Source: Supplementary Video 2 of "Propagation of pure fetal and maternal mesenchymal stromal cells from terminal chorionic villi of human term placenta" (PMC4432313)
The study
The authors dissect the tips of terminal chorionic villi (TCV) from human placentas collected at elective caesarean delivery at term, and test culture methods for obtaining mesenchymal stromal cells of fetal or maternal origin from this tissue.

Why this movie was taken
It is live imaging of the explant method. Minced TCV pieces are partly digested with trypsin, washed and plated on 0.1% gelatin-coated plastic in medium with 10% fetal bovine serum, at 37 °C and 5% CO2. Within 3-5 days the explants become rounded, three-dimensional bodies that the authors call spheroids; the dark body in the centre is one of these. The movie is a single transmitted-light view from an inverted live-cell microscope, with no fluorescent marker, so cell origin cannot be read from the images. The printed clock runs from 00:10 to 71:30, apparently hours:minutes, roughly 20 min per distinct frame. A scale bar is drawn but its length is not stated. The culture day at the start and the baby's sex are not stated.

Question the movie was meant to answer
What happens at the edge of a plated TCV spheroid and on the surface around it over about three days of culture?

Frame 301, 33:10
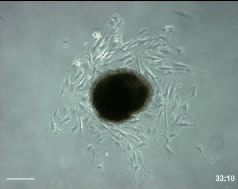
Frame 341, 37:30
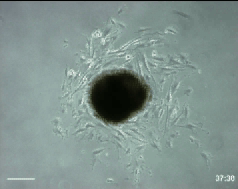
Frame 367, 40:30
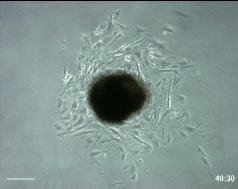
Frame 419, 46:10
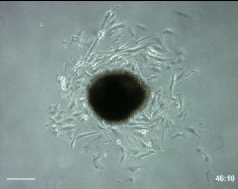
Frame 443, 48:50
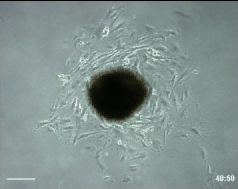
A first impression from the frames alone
Outward-pointing spindles hold one site for about 40 hours beside a tangential band. Seen: from about 30:30 to 71:30 nearly every close-up shows a few long spindles pointing outward from this shoulder, while cells just above the tissue run along its edge. The two orientations meet at a sharp junction, which stays roughly in place while individual bundles elsewhere form and break up. The notes describe edge-following but not this stable exception. Established: crowded spindle-shaped cells can order like a nematic, with defects where orientations conflict. Inference: the junction could be a trapped orientation defect, a fixed exit portal from the tissue, or a matrix track laid by early leavers. Each implies that the tissue boundary sets a lasting pattern although the cells move.

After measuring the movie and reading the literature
Cells hold a Y-shaped crossing beside placental tissue
Beside one cultured piece of human placenta, a few long cells pointing away from the tissue met a curved band of cells at nearly the same spot for about 40 hours, and this may be no more than one or two slow cells under a steady band.

Three tests a strong claim needs came out badly or could not be run. The held defect was not found at the matching place in the other spheroid (6 of 14 windows, below chance level). The spindle is not fixed to the dish throughout. Cell identity cannot be followed across 43-50 h, and matrix was not stained.

What remains is a real pattern in one spheroid. Stromal cells crawling out of a plated villus form a loose collar. At one shoulder, outward-lying spindles and a band over the top differ by more than 45 degrees in 125 of 125 distinct frames after 30 h, against about a third of frames in the first day. The orientation field has a comet-shaped (+1/2) defect there in 24 of 28 windows of 1.5 h, where random rotation of the defects gives at most 13 at the 99th percentile. Removing static background leaves it in 11 of 14 three-hour windows. The null is weak, because it discards the slowness of the whole collar. Another +1/2 site holds in 19 of 28 windows, another bearing is outward in 95% of late frames, and local direction is no steadier at the shoulder than at the median collar position. The reader's "stable exception" is therefore too strong.

The image at the shoulder changes slowly: its 20-minute autocorrelation exceeds all 64 comparison patches, and kymographs show a nearly continuous line from 25 to 71 h. By eye there are two episodes, with a new vertical spindle appearing beside the tissue at 48-50 h. During the first, the spindle shifts with the tissue (slope 1.07, r 0.81). At 57-67 h it mostly stays (slopes 0.21-0.35) while the tissue edge retreats about 8 px. So neither a fixed exit in the tissue nor a fixed track on the dish explains the whole 40 hours. One or two lingering cells under a steady band is the simplest cause; a trapped defect or matrix memory is possible but untested.

The other movie shows a similar arch, band above and spindles outward, from 30 to 85 h, with regions chosen after seeing it.

The source paper's Figs 2-5, Fig. S8 and supplementary text do not describe this. Stationary comet defects, attributed to secreted matrix, are known in myoblast sheets. What is new is one example at the edge of a living explant. Labelled cells and fibronectin staining at the end would decide its cause.

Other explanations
1) Lingering cells: one or two slow, well-adhered cells under a stable band. For: near-continuous line, highest 20-min autocorrelation of 64 patches; first spindle moves with the tissue as an attached cell would. Against: an apparent handover at 47-50 h, seen by eye once. About 55%, now the leading cause.
2) Fixed exit portal. For: attachment to the tissue at 28-47 h (slope 1.07); second spindle first appears beside the edge and lengthens outward. Against: no stream of leaving cells seen; no tracking done; at 57-67 h it stays while the edge retreats 8-9 px. About 10%.
3) Matrix track from early leavers. For: site reoccupied after 47-50 h, n = 1. Against: no stain; first episode shifts with the tissue. About 15%, included in the 30% for a trapped defect.
4) Chance or general slowness. The site exceeds a weak null, but (110,146) holds 19/28 and -1/2 sites 17/28: long memory is partly a property of the whole collar. Cannot be excluded as the reason for this one.
5) Artefact. The streak and ring are optical dirt, at the same pixels in both movies, and give no drift measure; a bright bead wanders 1-4 px, with one tracking jump and perhaps a change of object after 56 h, so small stage drift is not excluded. Early-median subtraction keeps the defect. <3% for the junction itself.
6) Common direction bias, because both arches are at upper right: global orientation differs (14 deg, 0.11; 152 deg, 0.16). Not excluded with two spheroids.

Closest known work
Nearest opened: PMC10019763 (passages), Crisscross multilayering: in C2C12 sheets a subpopulation of +1/2 defects is stationary, attributed to secreted matrix acting as defect-shaped tracks; 14 of 15 became bilayers; also seen in RPE1. Same: a +1/2 held for long in spindle-shaped cells. Left as new here: one example beside a living tissue explant in a non-confluent primary outgrowth; cause and bilayering untested. It cites Elsdale and Foley on immobile frontiers in human fetal lung fibroblasts (PMC2107743 tried, not available).
PMC13594122 (passages opened): primary myoblasts, a subset of defects stable for the whole experiment, with fibronectin remodelling; no tissue boundary.
PMC10372565 (passages opened): fibroblasts on ridges that impose +1 and -1 defects; different.
PMC8478414 (abstract only): rat fibroblasts align radially at the boundary of circular patterns. PMC6816557 (abstract only): fibroblast-matrix feedback model.
Searches found no report of a held orientation defect beside a tissue explant; the index covers titles and abstracts only.

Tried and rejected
Permanent substrate anchoring, claimed in my first version: rejected after a check (spindle follows spheroid with slope 1.07 at 28-47.5 h; defect 24/28 in dish and 20/28 in spheroid coordinates). Streak as drift marker: optical dirt. Patch displacement at 60.5-66 h: shoulder -1.7 px, band -1.3, other regions -2.0 to -4.8, spheroid -6.1; not specific to the shoulder. Correlation of defect x with spheroid x after 52 h is -0.57, no help to either frame. Radial order by bearing under-rates oblique spindles. Direction-persistence map does not single out the shoulder. Raw defects in Video 1 were dominated by static dirt, replaced by a check. A check failed on array size, rerun as a check.

